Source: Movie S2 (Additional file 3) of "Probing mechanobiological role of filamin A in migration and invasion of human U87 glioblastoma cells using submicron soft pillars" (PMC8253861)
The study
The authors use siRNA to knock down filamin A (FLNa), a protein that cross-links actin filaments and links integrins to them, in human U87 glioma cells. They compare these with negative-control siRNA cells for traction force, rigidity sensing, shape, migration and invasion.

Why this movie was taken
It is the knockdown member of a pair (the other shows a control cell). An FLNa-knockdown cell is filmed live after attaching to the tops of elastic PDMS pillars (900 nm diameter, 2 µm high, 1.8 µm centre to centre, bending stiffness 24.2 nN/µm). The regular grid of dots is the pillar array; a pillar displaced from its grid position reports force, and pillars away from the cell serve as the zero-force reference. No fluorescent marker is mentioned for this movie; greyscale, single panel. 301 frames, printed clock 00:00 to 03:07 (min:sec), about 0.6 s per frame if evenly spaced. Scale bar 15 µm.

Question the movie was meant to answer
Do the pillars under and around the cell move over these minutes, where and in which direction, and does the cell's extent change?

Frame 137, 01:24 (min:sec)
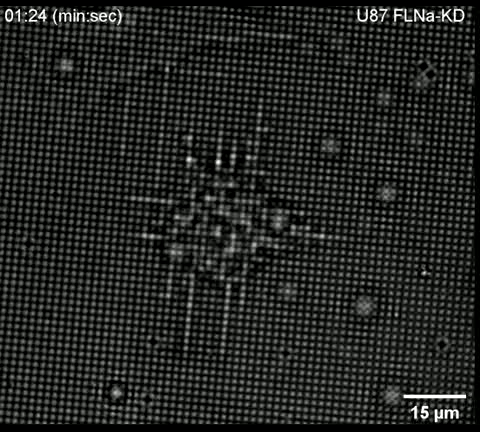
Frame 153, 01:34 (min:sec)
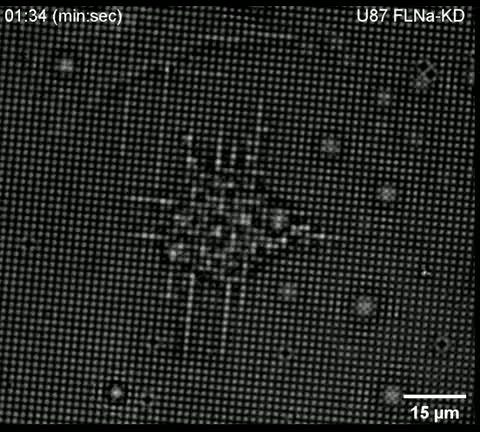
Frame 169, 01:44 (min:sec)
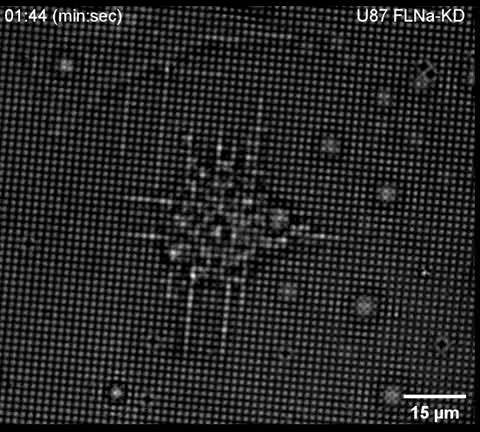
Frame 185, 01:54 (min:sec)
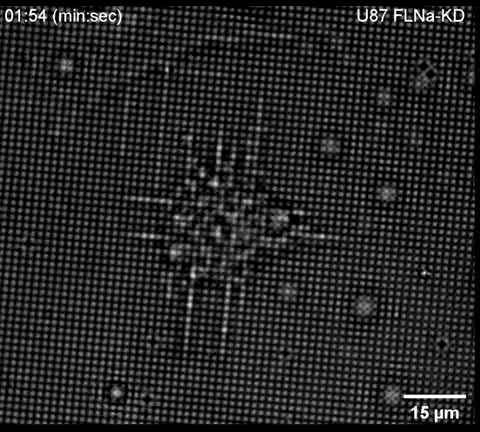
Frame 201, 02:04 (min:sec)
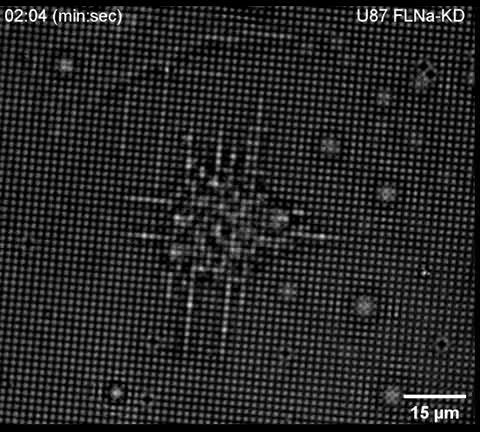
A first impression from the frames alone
The same two edge posts draw together, part, and draw together again about a minute later. Seen and noted: this pair closes by about 0.4 µm near 01:28-01:39, reopens by 02:13, closes again by 02:28 and partly reopens by 02:44. Established: cells on submicron pillars make local actomyosin contractions between neighbouring posts when testing rigidity. Inference: after filamin A knockdown the cell may retry the same adhesion pair instead of stabilising it or moving on. Other cells show failed or repeated rigidity tests when a linker is missing. The main alternative is optical: both posts brighten as they close, so a returning ruffle could pull their apparent centres together.

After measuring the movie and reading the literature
Edge post images approach twice, cause unresolved
At one tip of one filamin-A-depleted brain-tumour cell, the images of two neighbouring elastic posts move together, apart and together again about a minute later, but the movie cannot tell bending posts from light shifted by the cell.

The tests that would settle this finding, fluorescent post tops, myosin inhibition and many cells, cannot be run on this movie. The one discriminating test available, moving posts against stationary posts with a patch of light between them, did not decide.

Cells spreading on fine elastic posts can draw neighbouring posts together for some tens of seconds, usually read as testing stiffness. The paper says filamin-A-depleted U87 cells lack such opposed pulls at their edge early on. The first reader saw one pair apparently close twice.

The observation holds for that one pair in one cell. Its fitted gap falls from about 1.8 to 1.36 µm at frames 150-160, returns to 1.82 near 213, falls to 1.36 at 240-250 and recovers. No pair among 431 on empty grid varies as much. The first closure builds from about 0:40; the second takes some 6 s.

Whether the posts bend is close to even. For bending: equally bright frames differ in gap by 0.39 µm, the first closure starts before the upper post brightens, and a nearby post doubled in brightness without vertical shift. Against: the light-patch model fits as well, brightness and closure coincide in the second episode (r = -0.95), one outer flank barely moves then, and debris fakes static closures as large. The next column had seemed to close in support, but stationary posts explain its second episode equally well, so I withdraw it. I put bending in both episodes at about 45%.

Nor is the pair unusual. Its surroundings fluctuate like the textured cell body, where 32 of 370 pairs close twice and 10 open twice, many with physically impossible spacing. The control cell has 0 repeats in 1148 pairs against 34 of 922, but it never reaches that level of texture, so the difference says nothing about filamin.

The idea that the cell retries one adhesion because filamin is missing is untested. The apparent travel is about four times that of known rigidity-testing pairs on smaller posts, and knockdown cells of similar shape carry filopodia in the paper's Fig. 5B, so a filopodial pull or passing light is at least as plausible.

The paper plots no pair over time; its supplementary figure images could not be displayed. The nearest paper opened, PMC9343699, describes pairs pulled and released once, and repeated releases after DAPK1 inhibition. What remains new is a single, optically ambiguous repeat in one cell.

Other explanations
(1) Optical: a ruffle or filopodium returns and lights the gap between stationary posts; about 50%. For: bridge fit, zero-lag brightness, debris false closures. The paper shows filopodia on a similarly shaped knockdown cell (Fig. 5B). Against: matched-brightness frames and early onset.
(2) Noise, drift or codec; about 5%. Against: 0.4 µm exceeds all 431 quiet pairs.
(3) If bending is real, a filopodial or retraction pull rather than a rigidity test. Apparent travel, 0.2-0.3 µm per post, is about four times the 50-60 nm of tested pairs on smaller posts, and the first pull builds over nearly a minute.
(4) Retry of the same adhesion because filamin is missing: no adhesion or filamin signal; 1 knockdown and 1 control cell. Untested.

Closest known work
Nearest opened: PMC9343699. Fibroblasts on 500 nm posts pull pairs together 50-60 nm each for about 30 s, then relax; DAPK1 inhibition gives slower pulling with repeated release events. Same: opposed pair, transient, repeated releases after a perturbation. Differs: about 4x smaller travel, post size, cell type, protein. What is left as new: one pair of post images in one filamin-depleted glioma cell closing, fully reopening and closing again after about a minute.
PMC7672867 (opened): same group and pillars; local contractions lost after nanoparticle treatment; no repeats per pair.
PMC5807060 (opened): cardiomyocytes repeatedly probe over hours.
PMC10225464 (opened): the returned passages held no repeat-pair data.
PMC2581916 (abstract only): periodic contractions in late spreading.
Meacci 2016, PMC5221581 (not available): contractile units and periodic edge retractions; may already describe repeats.

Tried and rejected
Drift, duplicates, codec: do not explain it. Outer flanks: mixed. Light bridge: could not be rejected. Second column as independent support: withdrawn after a check. Whole-cell counts: 34 of 922 box pairs close twice, 10 open twice; many extremes are impossible (0.45 of spacing), so these are not counts of contractions. In the edge class, 3 of 258 close twice and 1 opens twice; this pair is not among the 3. The control has no pairs in either texture class, so the comparison fails. Lead-lag: no clear lag. Brightness-shift survey: shifts of either size occur, so no correction. Ten literature searches: no report matching the same pair retrying.

